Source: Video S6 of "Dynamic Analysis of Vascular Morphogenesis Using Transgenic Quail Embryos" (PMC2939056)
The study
The authors made transgenic Coturnix quail, Tg(tie1:H2B-eYFP), whose endothelial cells carry a fluorescent nuclear label, and use time-lapse imaging of cultured embryos to follow individual endothelial cells during early blood vessel formation.

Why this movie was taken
It follows the region of the paired dorsal aortae in a live transgenic embryo, with nuclei and endothelial surfaces labelled together. Green is H2B-eYFP in endothelial nuclei; red is taken to be injected QH1-A647, an antibody marking quail endothelial cells (the caption does not state the colours). The embryo lies dorsal side against the agar culture and is viewed from its ventral side by epifluorescence, 10× objective, 2×2 binning. It is a single two-colour view tiled from several fields, so straight seams are visible. Recording reportedly begins around stage 7–8. The printed clock runs from 0 to 420 min over 43 frames, about 10 min apart; the caption lists 92 time points, so this file may be an excerpt. No scale is given.

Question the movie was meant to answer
How do endothelial cells and the vessels they belong to behave on each side of the embryo over time?

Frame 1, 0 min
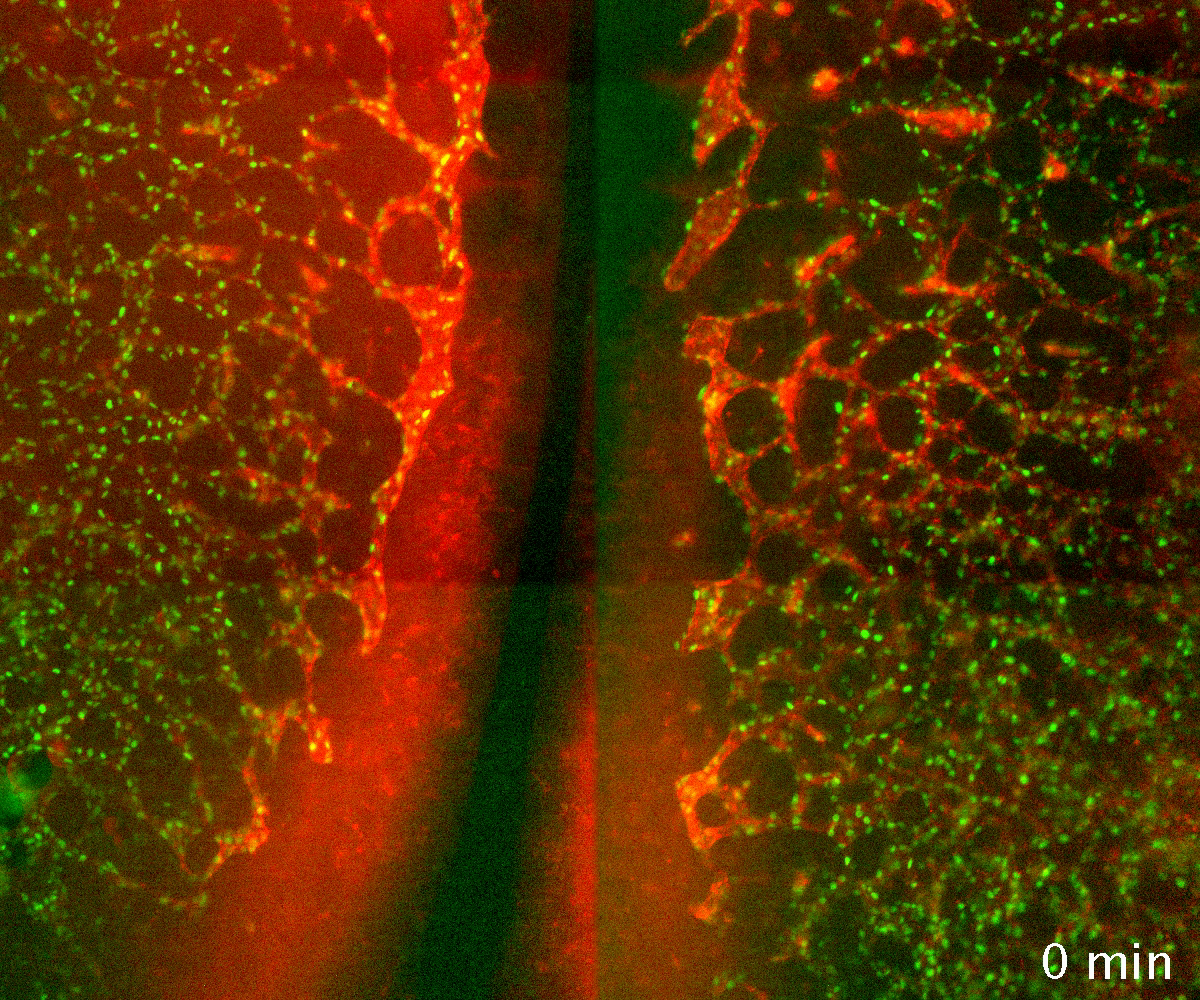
The embryo is building its paired dorsal aortae by vasculogenesis: angioblasts arise in mesoderm, join into cords and a polygonal plexus, and later open lumens. Tie1-driven H2B-eYFP marks endothelial nuclei, and QH1, presumably the second label, outlines their surfaces, so the movie can separate cells moving within vessels from vessels being carried along by the tissue. In other avian work, VEGF supports endothelial assembly, while BMP antagonists from the notochord help keep the midline free of vessels.

At the start, both aortic primordia already border an endothelium-free axial strip, but they differ in maturity. On one side, nuclei are packed into a nearly continuous cord, joined laterally to loops around avascular islands. On the other, the aorta is still a broken row of blunt clusters and short segments, partly linked through the neighbouring plexus. Both become patchier toward one end, probably caudal, as expected if assembly proceeds from head to tail. Farther out, many nuclei lie in a finer mesh with weaker QH1, which could reflect immaturity, antibody access or focus. Uneven QH1 background and the seams make brightness a poor comparison between sides. One frame cannot show lumens or flow; whether the gaps fill by cell migration, vessel fusion or tissue convergence is the question ahead.

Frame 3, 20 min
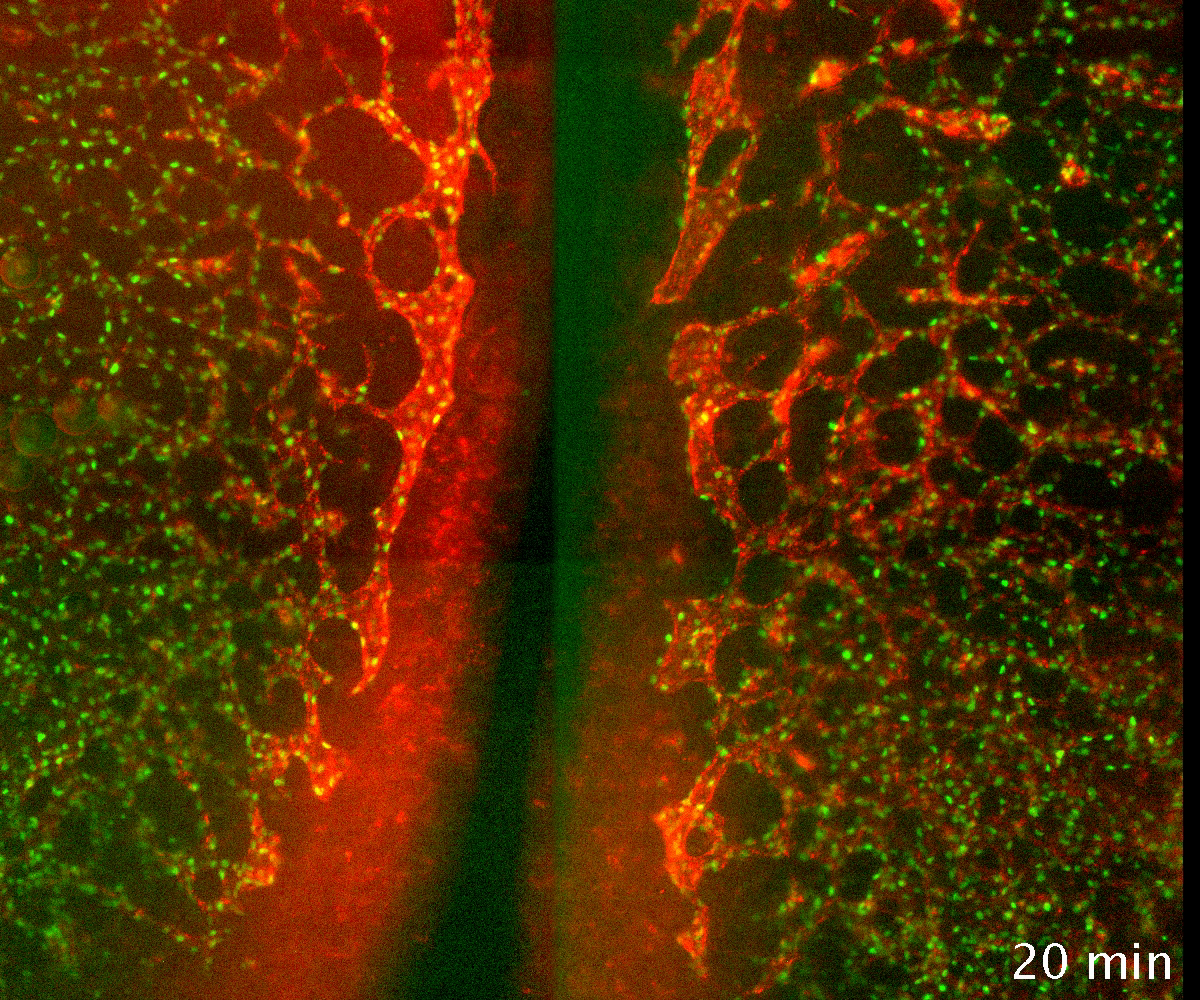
On the initially fragmented side, the aorta is now gaining continuity by fusion of neighbouring endothelial segments. Near the head end of the view, two blunt segments first joined only by a thin lateral strand have met along their medial edge, enclosing an avascular island. This took 20 minutes, so rearrangement and extension of existing cells probably bridged the gap, rather than proliferation. The next gap tailward remains open.

Whole clusters also move with their shape and nuclei largely preserved: caudal pieces on both sides shift tailward much more than cranial ones, which suggests they are partly carried by the elongating axis. The fragmented aorta also shifts medially while the plexus beside it hardly does, hinting at convergence, though realigned tiles make the distance between the two aortae unreliable.

The more mature cord stays continuous but is not static. It extends a slender medial protrusion, probably endothelial probing of the axial boundary, yet the midline itself stays free of endothelium.

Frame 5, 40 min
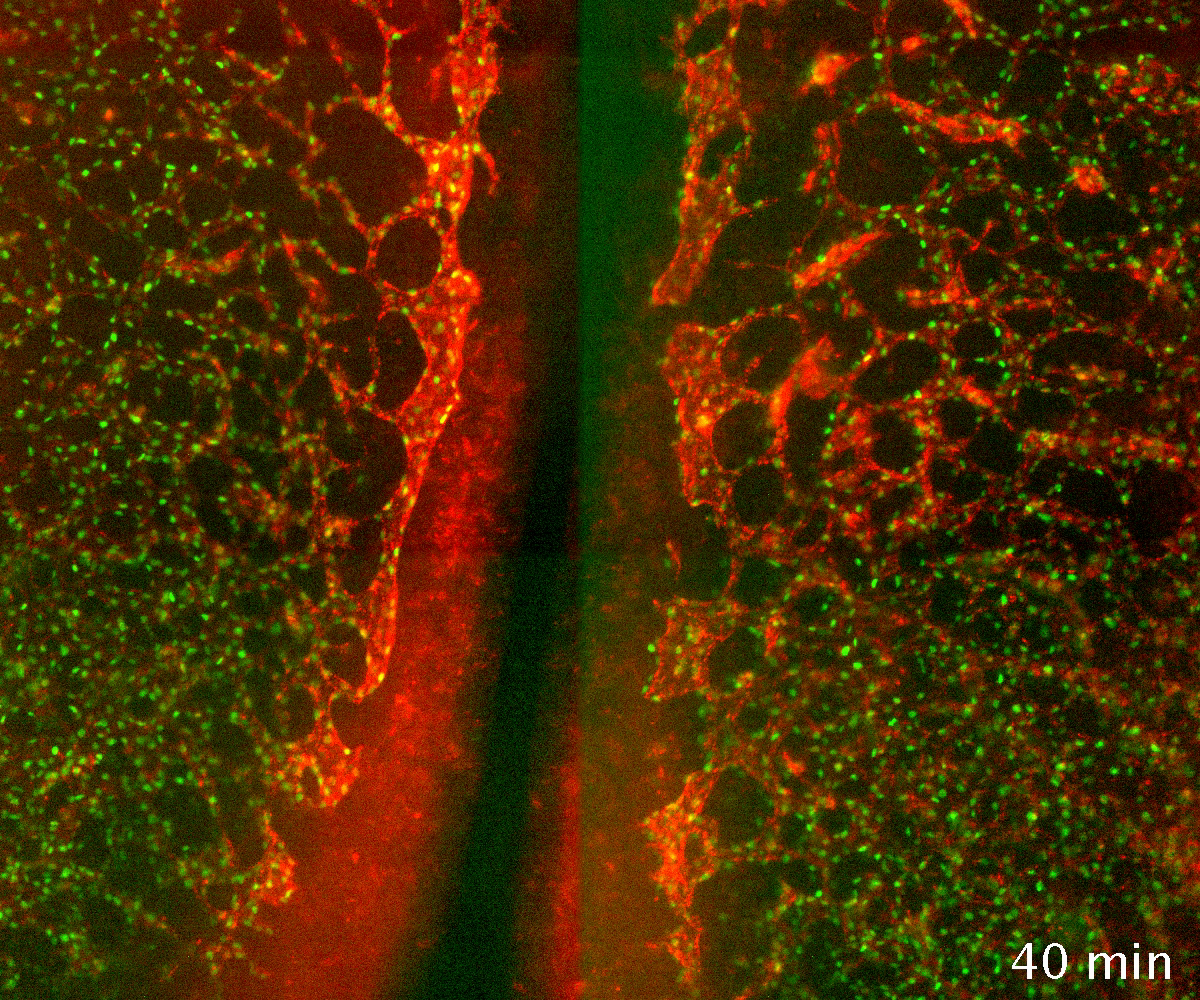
The endothelium is now adding links by sprouting and anastomosis, most clearly on the more mature side. Beside that cord, a short sprout that ended blindly in an avascular island and a process reaching toward it from the cord have joined into one thin strand, splitting the island in two. Just headward, a plexus branch that had stopped short has reached the ring beside the aorta. The cord's pointed tail tip also now meets the next cluster through a narrow bridge, lengthening the aorta by adding a preformed piece. Few nuclei lie in the new strands, so cell extensions probably make contact first and cell bodies follow; whether they carry lumens is unknown.

The fragmented aorta lags: its largest gap stays open, with two blunt ends facing each other, although the segments keep reshaping. The cord's medial protrusion persists but does not advance, so the axial strip remains vessel-free, consistent with a repulsive or non-permissive midline.

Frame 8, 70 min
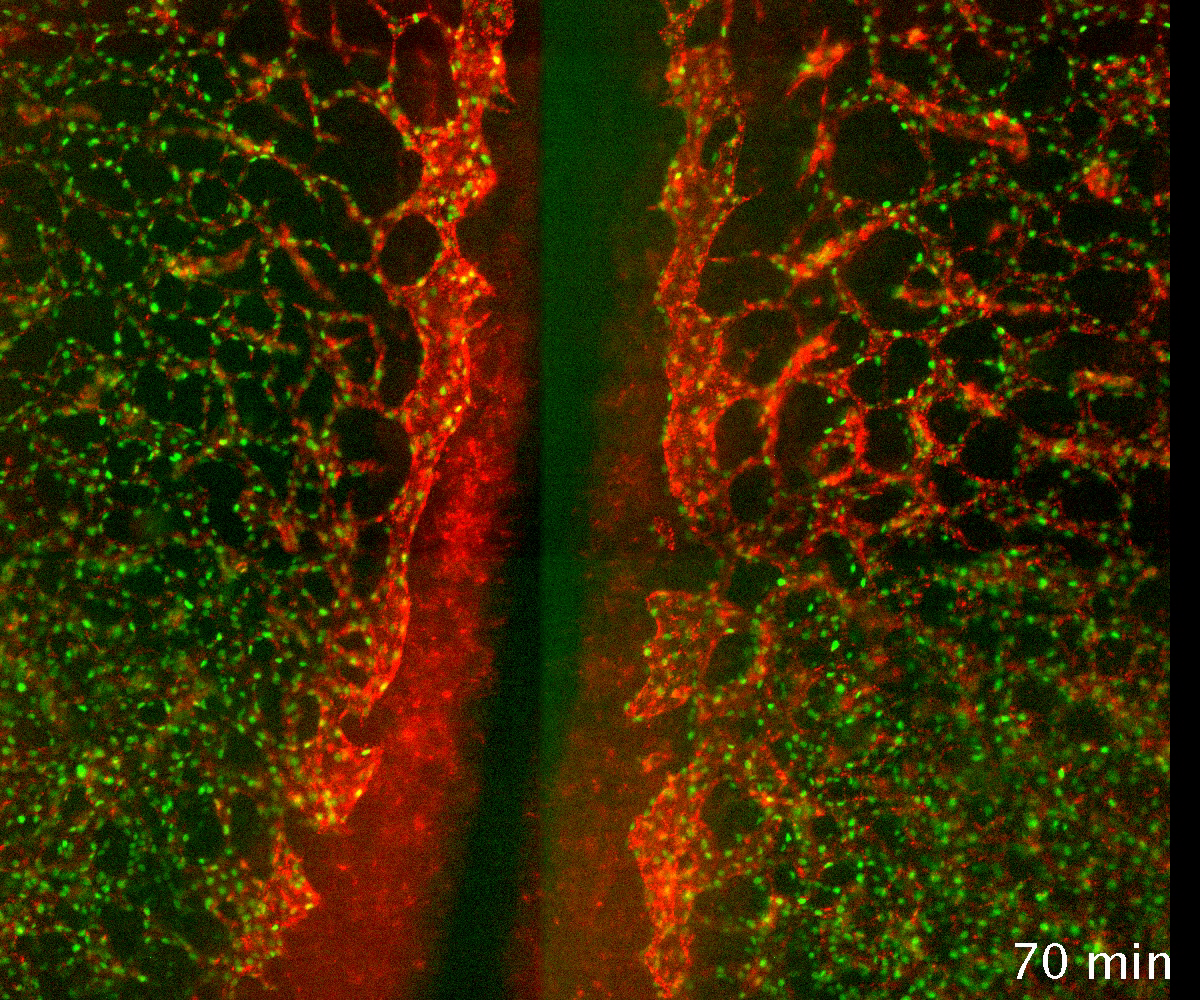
On the fragmented side, the aorta has now closed its most headward open gap by end-to-end fusion. The blunt tail tip of the cranial segment slid toward the next segment, touched it by about 60 min, and by 70 min the two form one continuous cord. The avascular hole just headward has narrowed to a slit. Cell rearrangement and tissue convergence probably combine here; the dense nuclei on both sides don't call for division. The next gap tailward is still open, with a small QH1-positive fragment in it, so assembly still runs from head to tail.

Both cords are also consolidating. On the mature side, the medial protrusion has merged into a broadened bulge, so it was probably the lead for new cells rather than mere probing, and short spikes line that edge. The tail cluster now joins the cord more broadly. Both aortae edge medially, but the plexus right beside them moves about as much; only the headward plexus farther out stays nearly still. That points to tissue carrying cord and neighbouring plexus inward together rather than to the aortae sliding past the plexus. The axial strip stays endothelium-free.

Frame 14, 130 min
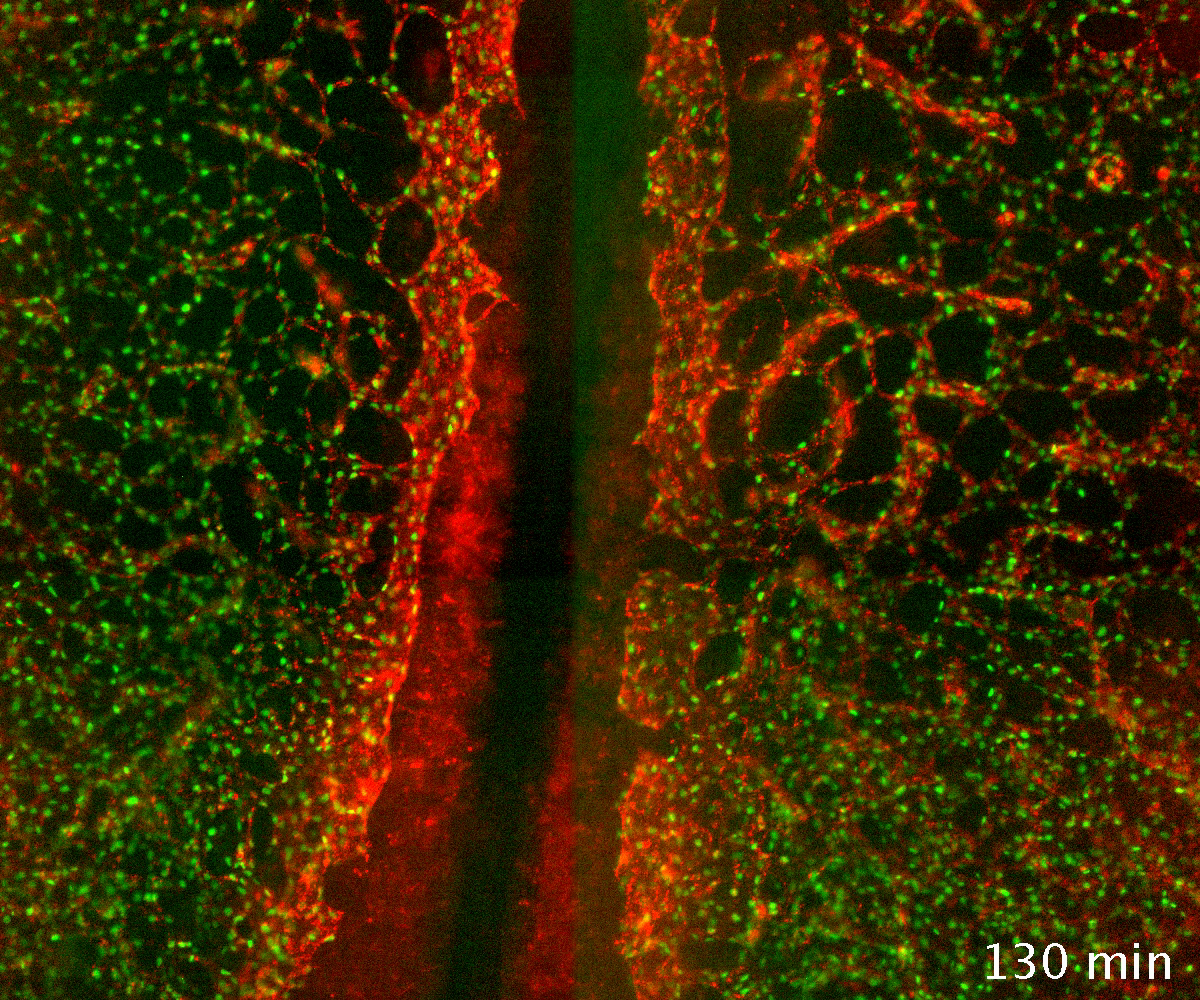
Both aortae are now changing from joined clusters into broader cords with straighter medial borders. On the mature side, the two tail clusters have fused with the main cord, beginning by about 90 to 100 min, so endothelium now runs unbroken through the view. Its thin stretch has thickened on the lateral side, where short links to the plexus filled in, which suggests that plexus cells are being added to the aorta. Two medial spikes now enclose a tiny hole, supporting sprout-tip fusion there too.

The fragmented aorta has widened and its internal slit has closed. The small QH1-positive fragment in its gap seems to have joined the cranial segment. The gap itself is narrower but not bridged medially, and the tailward one is reduced to a medial notch, so gaps appear to close first from the lateral, plexus side.

The aortae lie closer together, most clearly tailward, favouring convergence, although tile shifts limit measurement. Neither crosses the axial strip. Lateral QH1-positive vessels persist and increasingly ring the avascular islands; lumens remain unproven.

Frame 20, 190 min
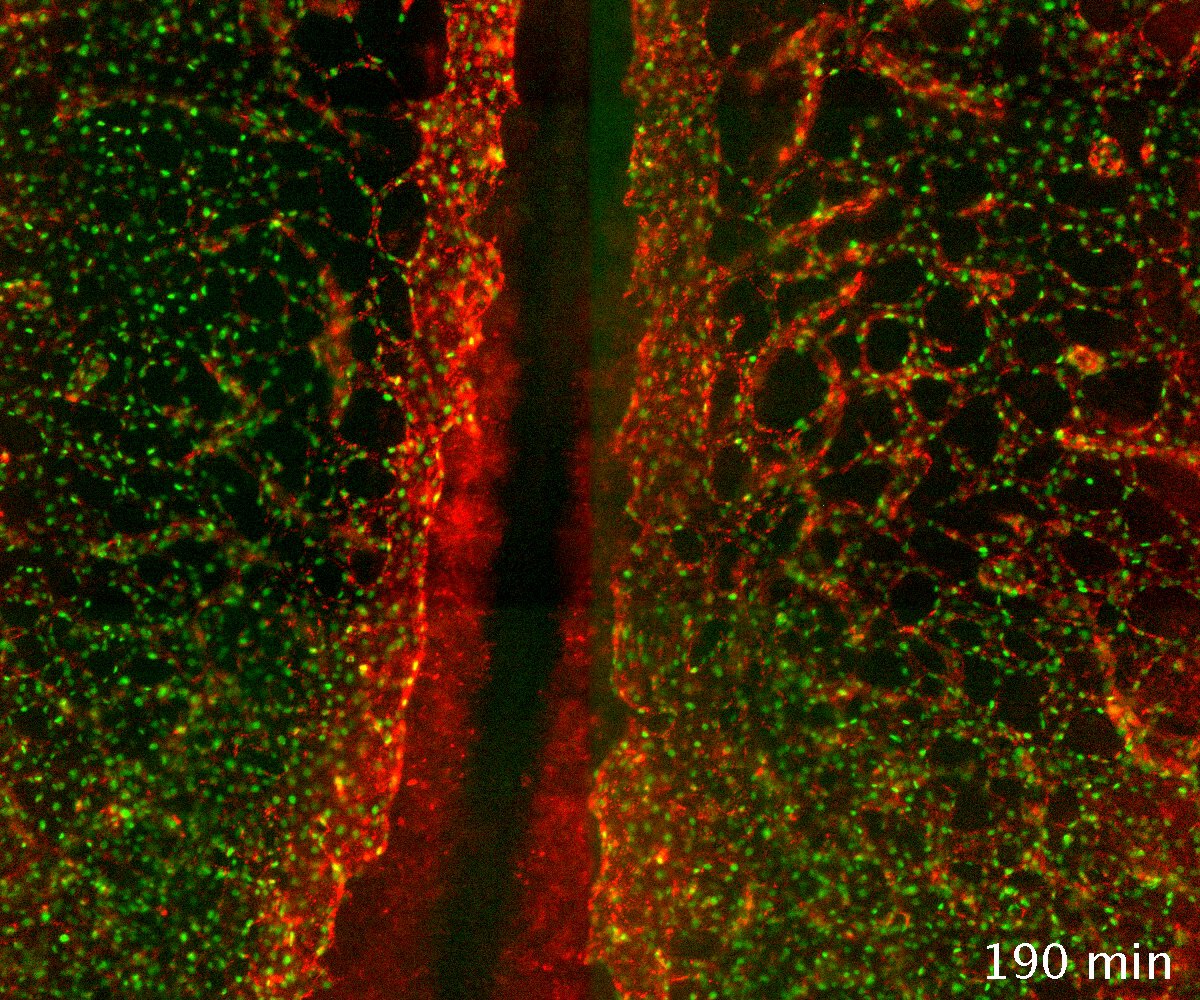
The fragmented aorta has now caught up: endothelium bridges its last full gap, so both aortae run unbroken through the view. The gap was already closed on its lateral, plexus side. From about 150 to 160 min, a lip of thin strands and nuclei grew headward from the tailward segment and met the facing segment medially, trapping a round avascular island. The bridge then thickened medial to the island, which is only slightly smaller now. Lateral linkage followed by medial meeting also enclosed an island at the first fusion, so this may be how segments usually join here. The tailward notch is becoming shallower around a small hole of its own.

This aorta has also widened headward, its medial edge advancing more than its lateral edge. Convergence alone would shift both edges equally, so cell spreading or recruitment from the plexus probably contributes; flattening around a lumen is possible but unseen. On the other side, the tiny medial hole is narrower but still open, and the tail has moved medially.

Beside the newly continuous aorta, several islands have shrunk and a thick plexus arc has broken into finer links. QH1 there looks more punctate, perhaps from antibody uptake, so dimmer outlines need not mean vessel loss.

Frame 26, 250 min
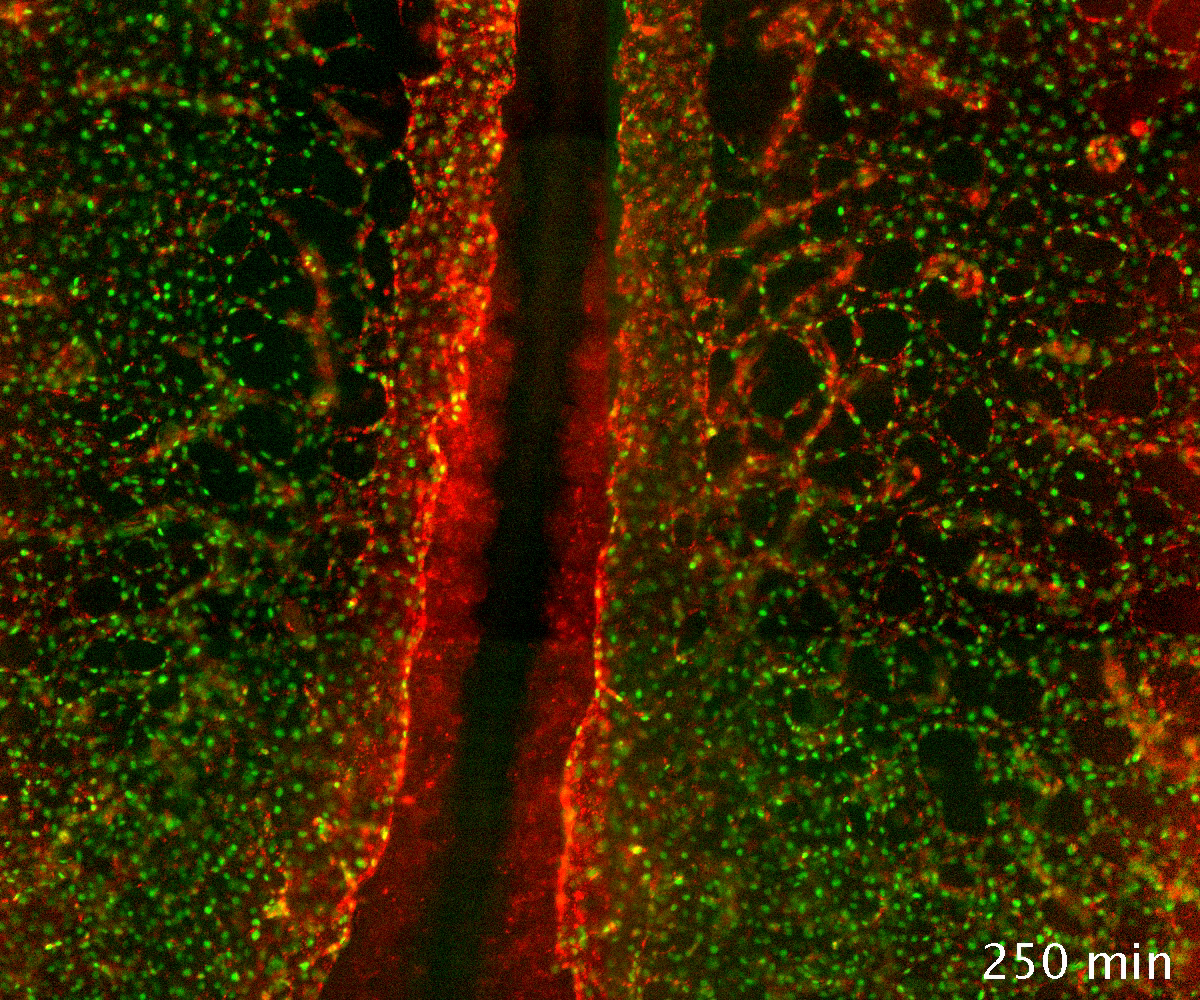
The aortae are remodelling from joined cords into smooth-sided vessels, mostly by refining the medial wall. On the later-assembling side, the tailward dent closes between about 200 and 240 min. Its two lips come together around a small hole that then fills, leaving a short QH1-positive spur running into the endothelium, probably the remnant of their seam. Tailward of it, the wall moves medially more than the neighbouring plexus does, supporting local convergence or spreading over passive carriage.

The earlier-maturing aorta fills the tiny hole left between its medial spikes by about 230 min, loses its medial bulges, and its tail step becomes a gentle slope. Along both medial edges, QH1 forms a sharper line with nuclei beaded along it, suggesting cells aligning along a shared border. A vessel wall seen edge-on would look similar, but no lumen is resolved. Headward, this aorta broadens slightly on its lateral side, narrowing adjacent islands, so plexus cells may still be joining.

Aortae, plexus and paraxial tissue all drift headward by similar amounts, so that shift is shared tissue movement rather than cells travelling within the vessels. The midline remains free of endothelium as the aortae draw closer, consistent with continued exclusion.

